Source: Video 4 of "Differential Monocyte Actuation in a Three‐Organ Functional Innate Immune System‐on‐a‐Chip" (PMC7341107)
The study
The authors build a pumpless human chip with cardiomyocyte, skeletal muscle and liver modules in separate compartments sharing one serum-free medium. They add human THP-1 monocytes to the medium and test how these respond to drug or inflammatory treatment.

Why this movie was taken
It is part of the basic description of the system before any treatment, one of four movies taken on days 1, 3, 5 and 7; this is day 7. The text cites it for control (undosed) systems. THP-1 cells were added on day 0 at 250,000 cells per mL, and inner housing surfaces were coated with albumin. A rocking platform (1 oscillation per min, 1° amplitude in the described protocol) drives medium between two reservoirs through the chambers. Single view, no fluorescent marker described. The dark lines with round ends are probably the wires and ten electrodes of the cardiac microelectrode array, but no label confirms this. Which chamber is filmed, the frame interval and the scale are not stated.

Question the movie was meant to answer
How do the THP-1 cells behave in the chamber on day 7, relative to the medium and the surfaces?

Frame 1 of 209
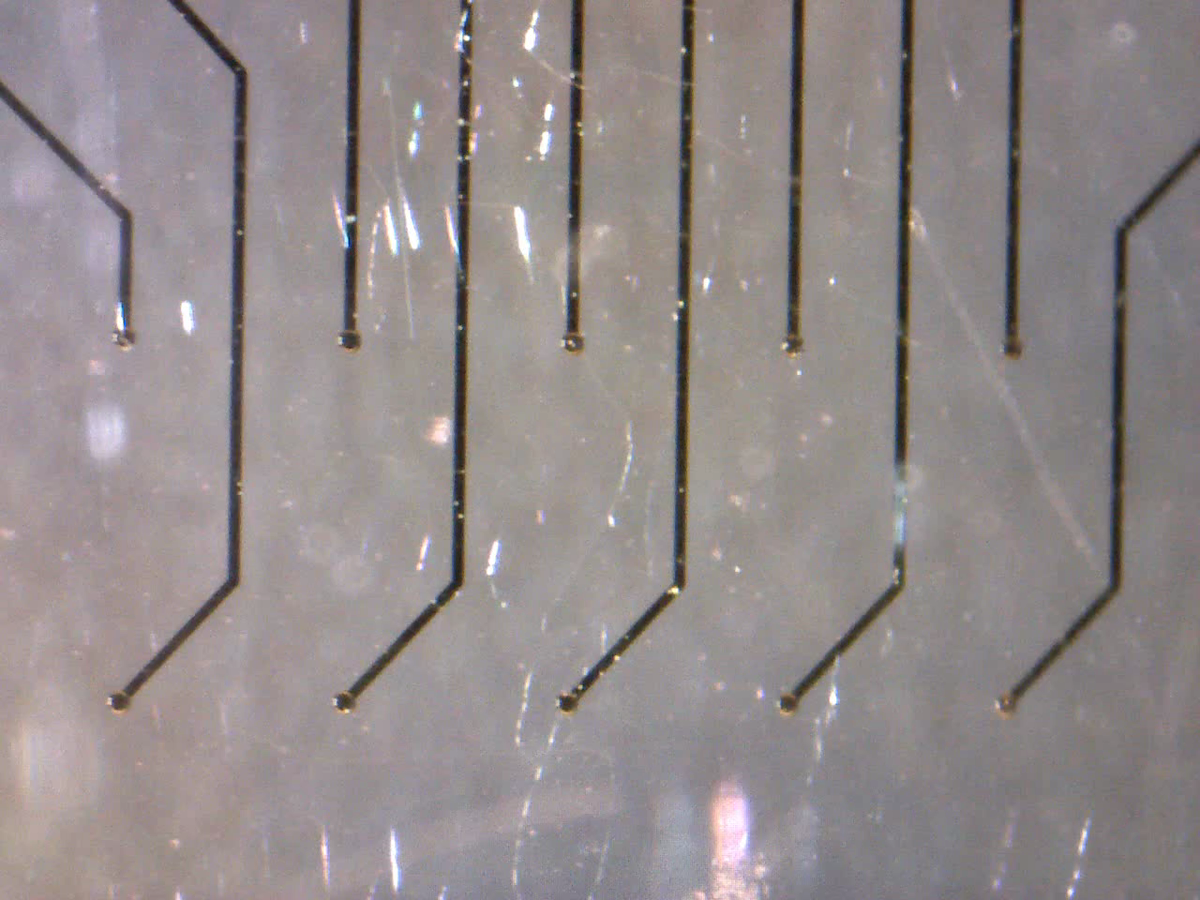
This chip keeps human cardiomyocytes, skeletal muscle and liver cells in separate chambers, joined by one serum-free medium in which THP-1 monocytes travel as the circulating immune component. THP-1 is a leukaemic monocyte line that normally grows in suspension as round cells; in other work, phorbol ester makes it attach, change shape and become macrophage-like [PMC7347797]. Here rocking tips medium back and forth between the reservoirs, so gravity should carry suspended cells through each chamber in alternating directions, while albumin on the housing limits sticking. No drug or cytokine has been given, so the movie asks whether monocytes are still riding the flow after seven days or have settled and attached.

The wires and ten round-ended contacts are probably the cardiac electrode array, which would make this the heart chamber, although I cannot resolve a cardiomyocyte layer. Small, compact, mostly separate specks lie across the view and along the wires; some are probably THP-1 cells. One granular body beside a long wire is several times wider than a speck, so it is probably a small cell aggregate or shed debris. At this magnification, debris looks similar, and the long bright streaks are more likely scratches or reflections than cells. A single frame cannot separate drifting cells from attached ones: specks that move together would be suspended, and those that stay fixed against the electrodes would be settled or adherent.

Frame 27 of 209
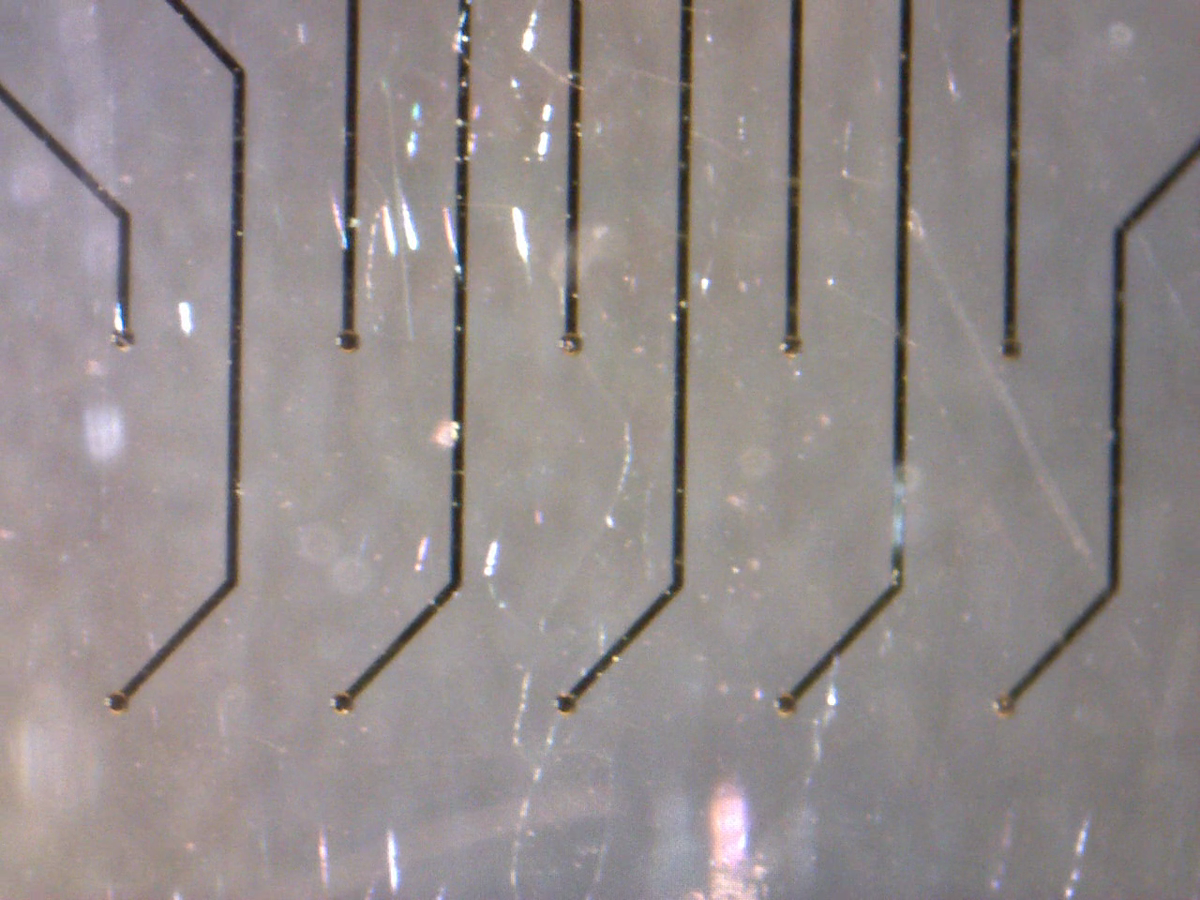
The medium is just starting to move, and it carries single small particles with it. At first the specks are almost still against the electrodes; then six that I can follow all drift in one direction and gain speed, typically covering about a sixth of the distance between neighbouring wires over the interval, and a third for the fastest. Travel in company at rising speed is what suspended cells would do as the level difference between the reservoirs builds after a pause or reversal. They are the right kind of object for single THP-1 cells, though no marker excludes debris.

The same onset disturbs material at rest. The granular body barely creeps until about frame 17, then steps downstream by about a quarter of its width onto the wire's edge by frame 21 and slows to a stop. A smaller body beside the outermost wire also shifts by about its own width between frames 13 and 22, then stops on bare floor. Both were therefore loose enough for weak flow to nudge, then caught or came to rest on a tether. Many other specks hold their places and could be settled cells, attached cells or marks on the housing.

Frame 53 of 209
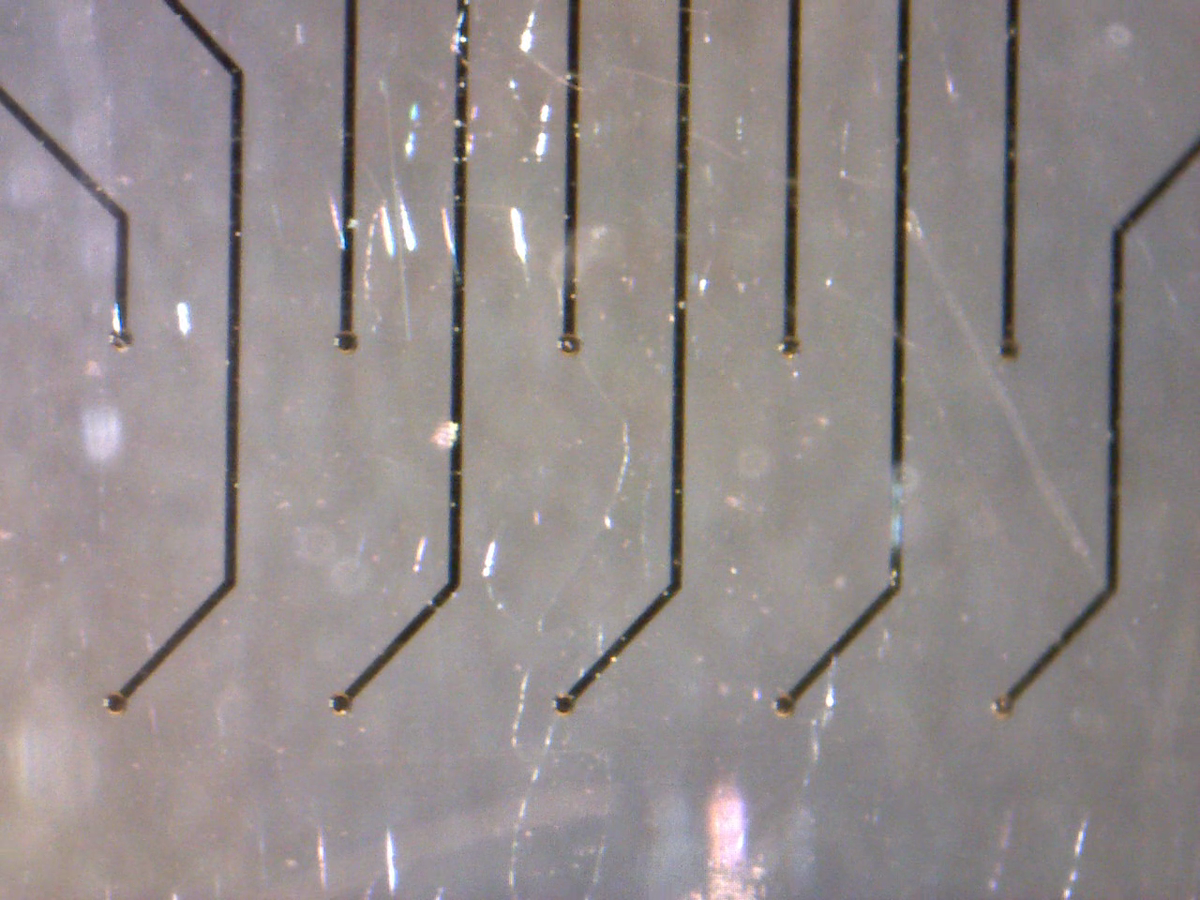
The flow is building: the drifting specks have roughly doubled their speed and keep the same direction. Ten can be followed, typically covering a third of the wire spacing in this interval, and the brightest about four fifths of it. Each speck already followed in the last interval speeds up, so the change lies in the medium and not in which particles happen to be visible. A slow whole-view shift carries electrodes and floor marks together and is separate from this transport.

The granular body stays at the wire's edge although the medium around it now moves faster than when it was first displaced. It advances by only a small fraction of its width, and the smaller body near the outermost wire is also still. Both therefore appear to be held at their new positions, by local stickiness, a tether or, for the granular body, the raised wire edge; I cannot tell which. Several bright specks on the wires also persist. Moving and stationary particles thus coexist, but nothing shows a THP-1 cell spreading or becoming macrophage-like, although cell shape is not resolved at this magnification.

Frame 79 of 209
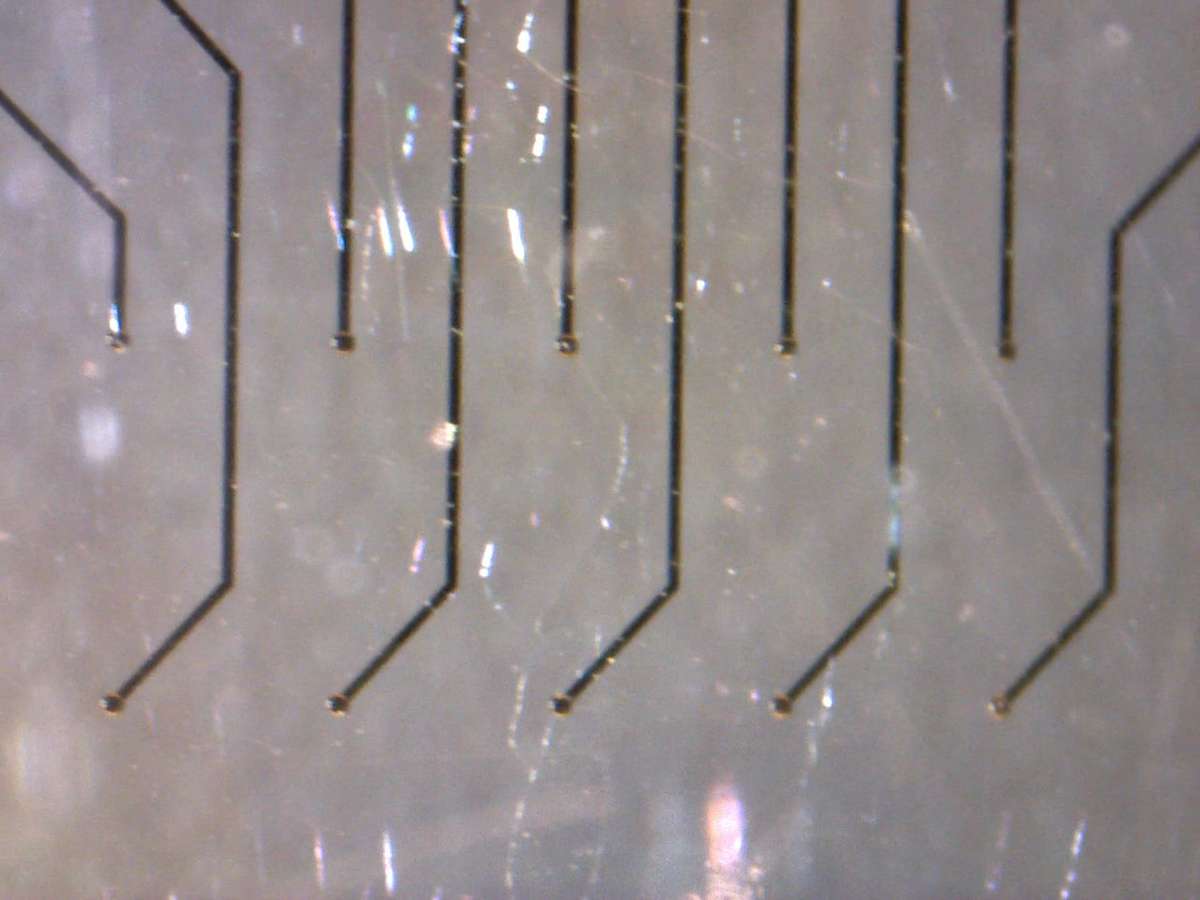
The medium carries the specks faster still, with no reversal. They typically cover about half the wire spacing over this interval, and the brightest rather more than a whole spacing, passing over the long wire beside it on the way. The spread of speeds, about threefold, is what laminar flow would give if cells ride at different heights, with the slowest nearest the floor; I cannot measure height directly.

The bright points that come and go over the wires have an explanation here: pale particles are faint against the grey floor and light up as they cross dark metal, then fade again on the far side while continuing along the same line. At least some of this flicker is therefore passing suspended material, probably THP-1 cells.

The granular body remains at the wire's edge with the same outline, and other bright specks hold their places against the electrodes. As the flow is now about three times faster than at the start, their stillness is not explained by slack medium. They are held, shielded in the slow layer at the floor, or part of the surface itself.

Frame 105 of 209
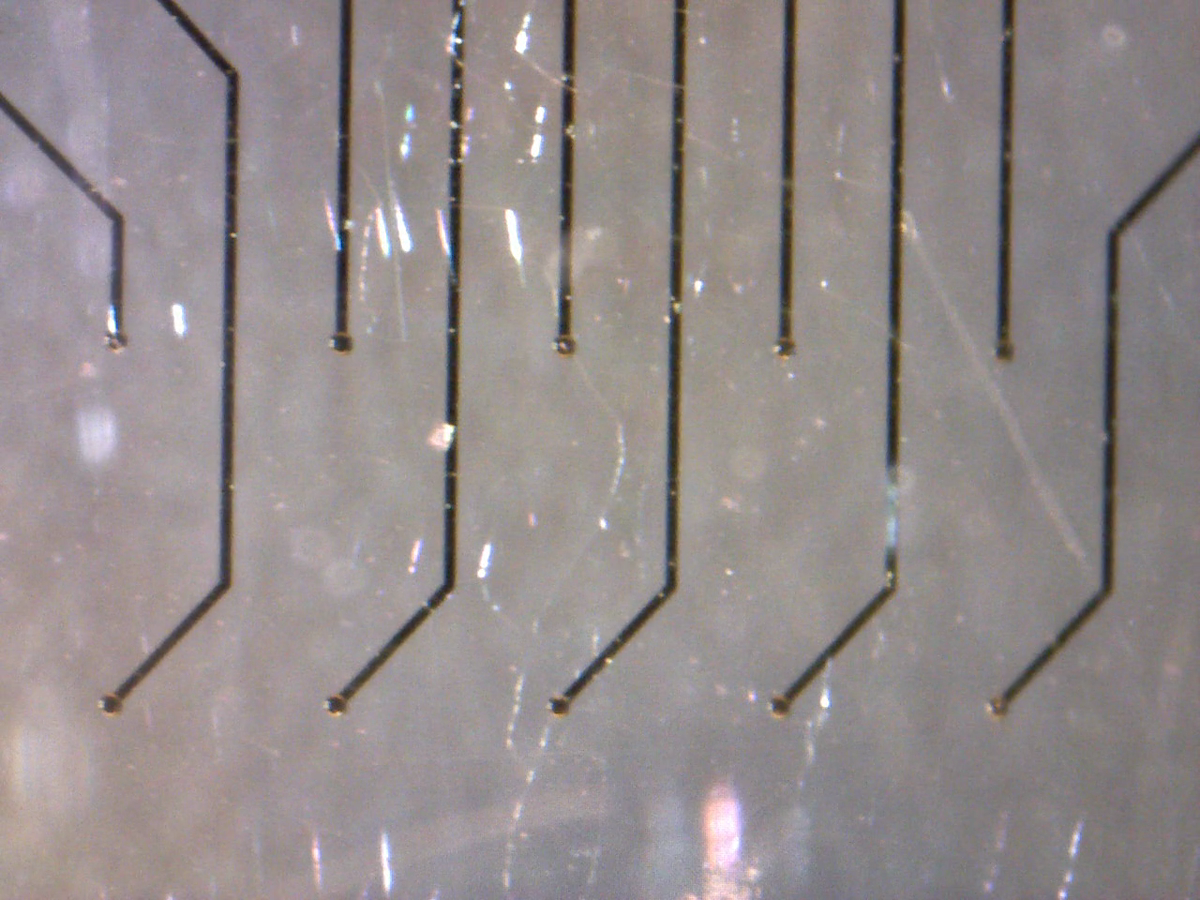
Suspended particles are streaming past the electrodes, now four to five times faster than at the start. Typical specks cover two thirds of the wire spacing in this interval and the fastest about one and a half spacings, all in the same direction. One newly enters from the upstream side and lights up on the outermost wire around frame 102; because it can be followed before and after the wire, that brief bright point is a travelling particle and not flicker. Single, separate particles of this kind fit THP-1 monocytes that have stayed non-adherent, although their identity is not marked.

The granular body still does not move, despite a flow much stronger than the one that first nudged it to the wire. This is a modest natural test of its hold, and it argues that the body is more than simply resting. For the small fixed specks the test is weaker: drag falls steeply toward the floor, and some may be scratches or housing marks that could never move. Firm adhesion of monocytes is therefore neither shown nor excluded.

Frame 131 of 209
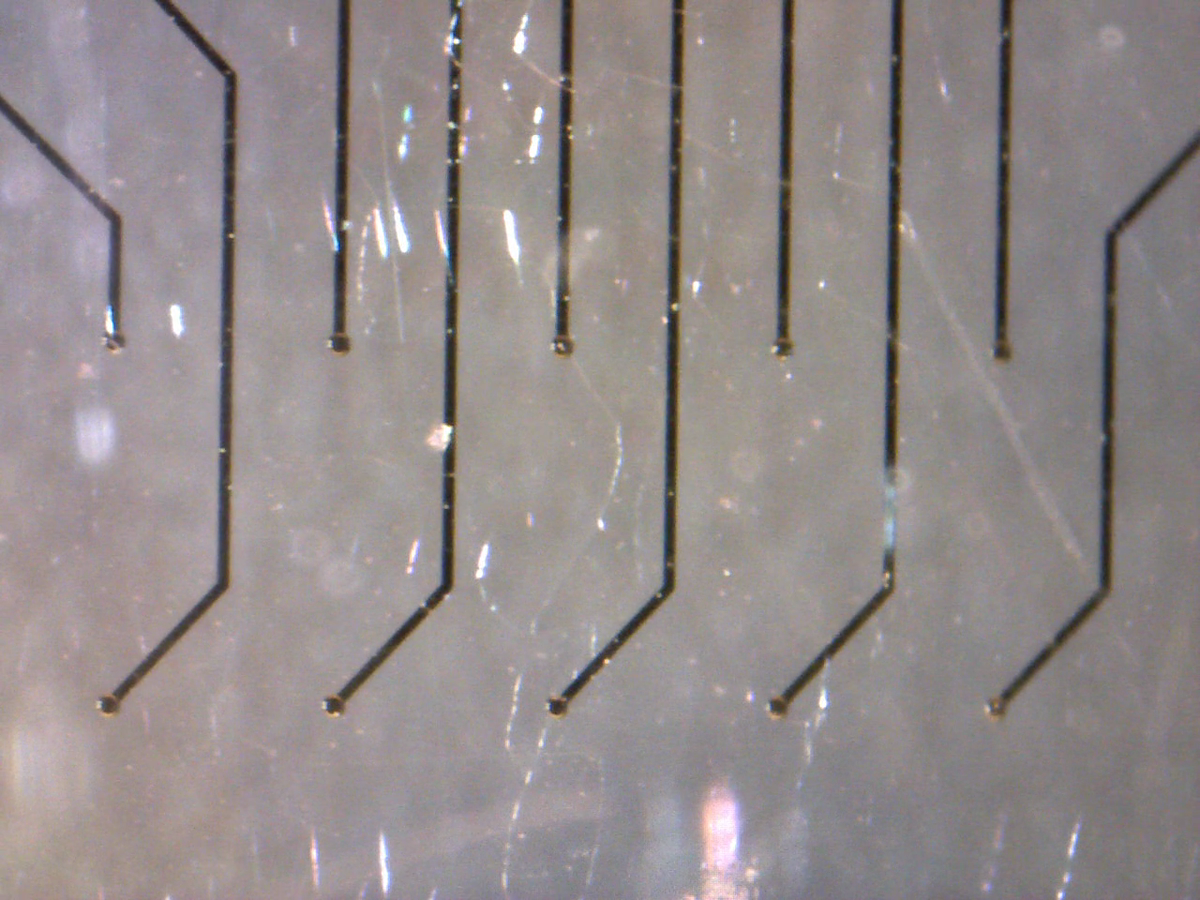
The flow is near its peak in this movie. One speck that has been followed from the beginning gains only slightly more speed, and a faster one keeps an almost constant pace, so the driving level difference is no longer growing much. The particle that crossed the outermost wire earlier lights up on the second wire at about frame 118 and continues beyond it toward the third. It is one suspended object travelling through the chamber, probably a THP-1 cell, and it neither pauses nor rolls to a stop at the metal.

The granular body keeps its outline and its place at the wire's edge even at this flow. Bright specks on the wires also persist while others pass close by, so particles that share the same view differ in mobility. A real difference in attachment could cause this, but so could height above the floor or a fixed mark mistaken for a cell. There is still no evidence of monocytes attaching or spreading.

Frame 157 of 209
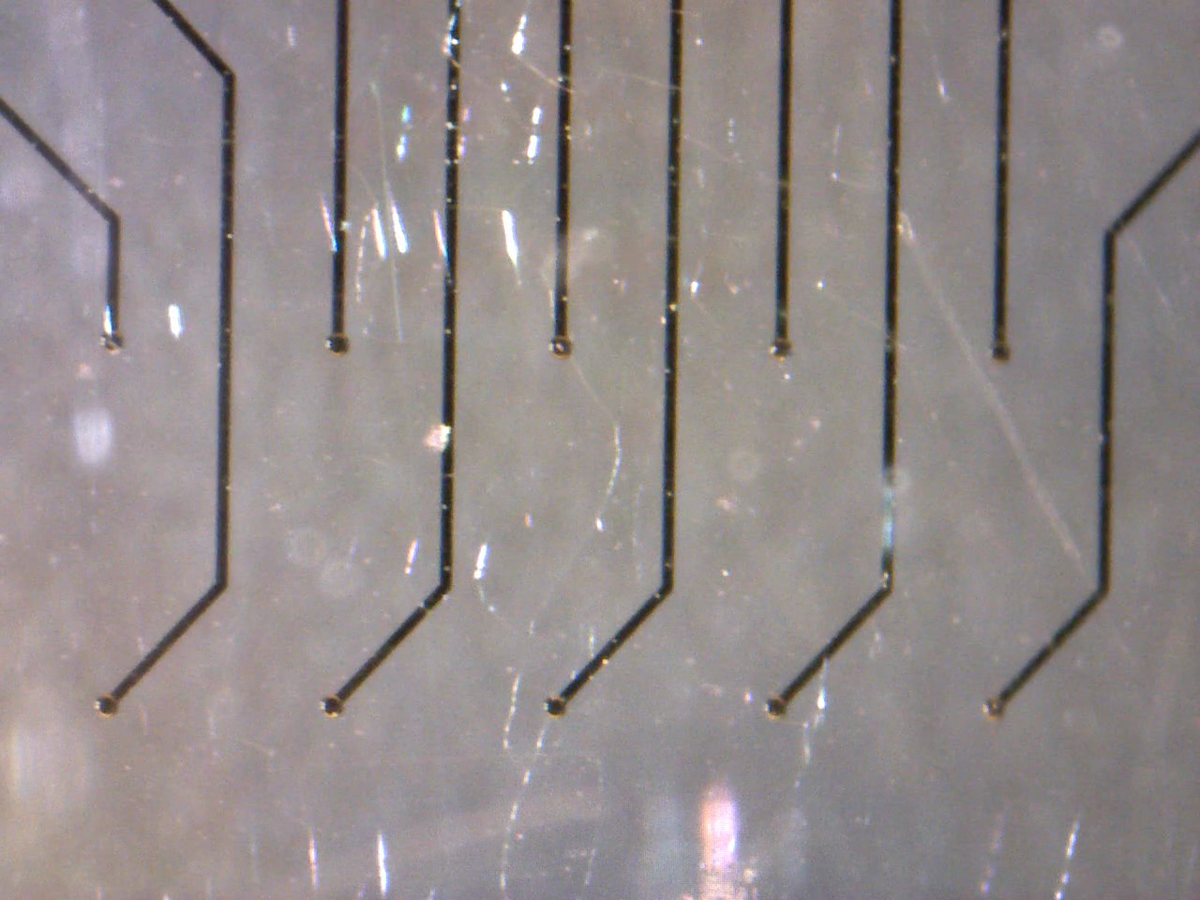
The flow has passed its peak and begins to ease, but the medium still carries many specks. Eleven can be followed, all in the same direction, typically covering about three quarters of the wire spacing. The speck followed from the beginning slows by roughly a seventh, and the particle that crossed the first two wires lights up on the third near frame 138 and has almost reached the fourth by the end, a little slower than before. A rise and then a fall in speed is what one stroke of gravity-driven flow should look like, as the reservoir levels approach balance; the unstated frame interval prevents matching it to the one-minute rocking cycle.

Several faint, blurred rings stay fixed relative to the electrodes while particles drift across the chamber, so they are more likely marks or droplets on the housing than material in the medium. The granular body also keeps its outline and place. Nothing seen to be drifting comes to rest on the floor or wires, and no spreading or growing clump suggests activation.

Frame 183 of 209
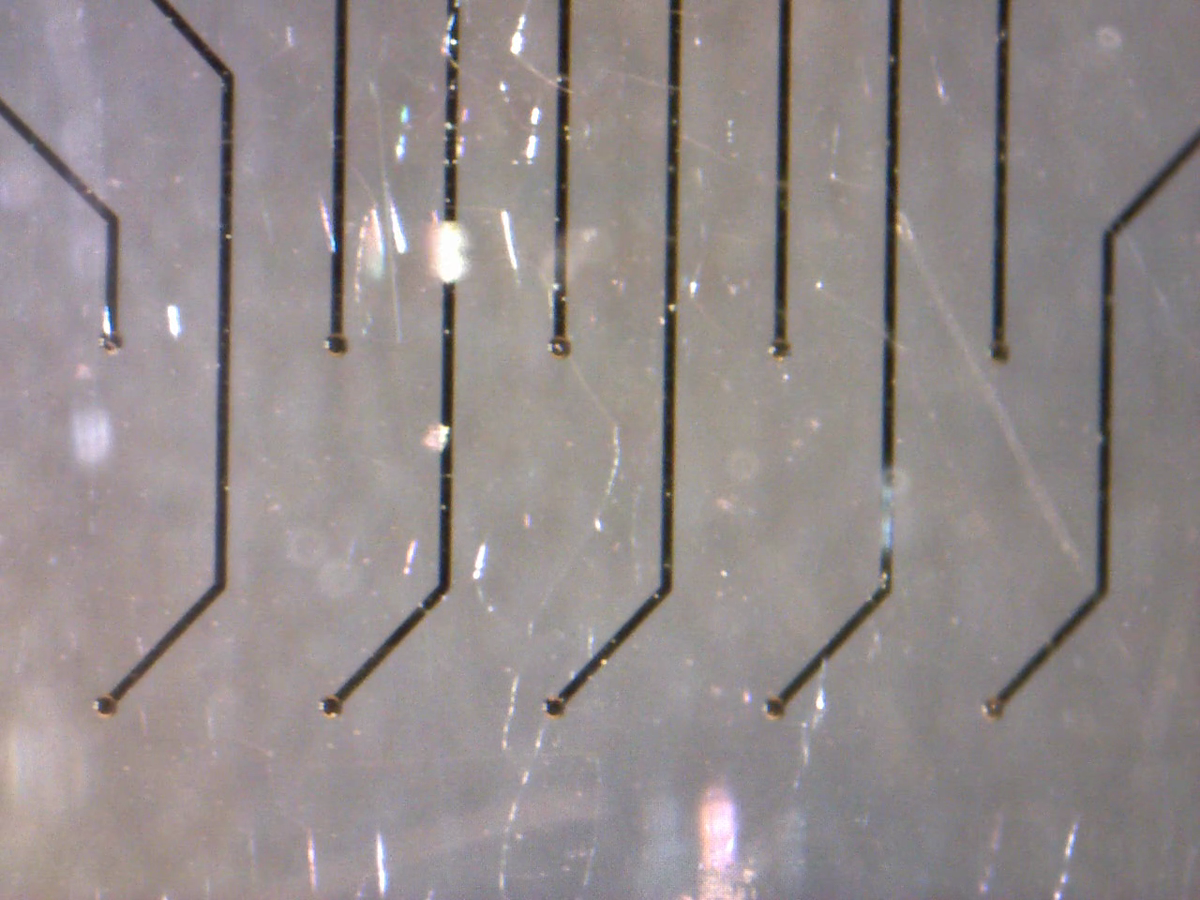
The medium now brings in a large body along with the small specks it was already carrying. The body enters from the upstream side at frame 158 and passes the outermost wires, reaching the fourth by frame 183 at a nearly steady pace. It is more than half a wire spacing across and about five times the area of the granular body, so it is probably a loose THP-1 aggregate or shed tissue debris, not one monocyte. Its outline changes as if it tumbles, though its brightening over dark metal adds to this. It travels several times faster than the specks, and it is blurred and hides the wires, which fits a path higher in the flow, away from the slow layer at the floor.

The specks meanwhile continue to slow, typically covering a little under two thirds of the wire spacing. At the third wire, a bright speck that had held its place since the start is overrun by the body around frames 175 to 178 and is gone afterwards. Contact or the body's wake probably swept it off, so at least some stationary particles are only weakly held and the body may reach closer to the floor than its blur suggests. The granular body, off this path, stays at its wire.

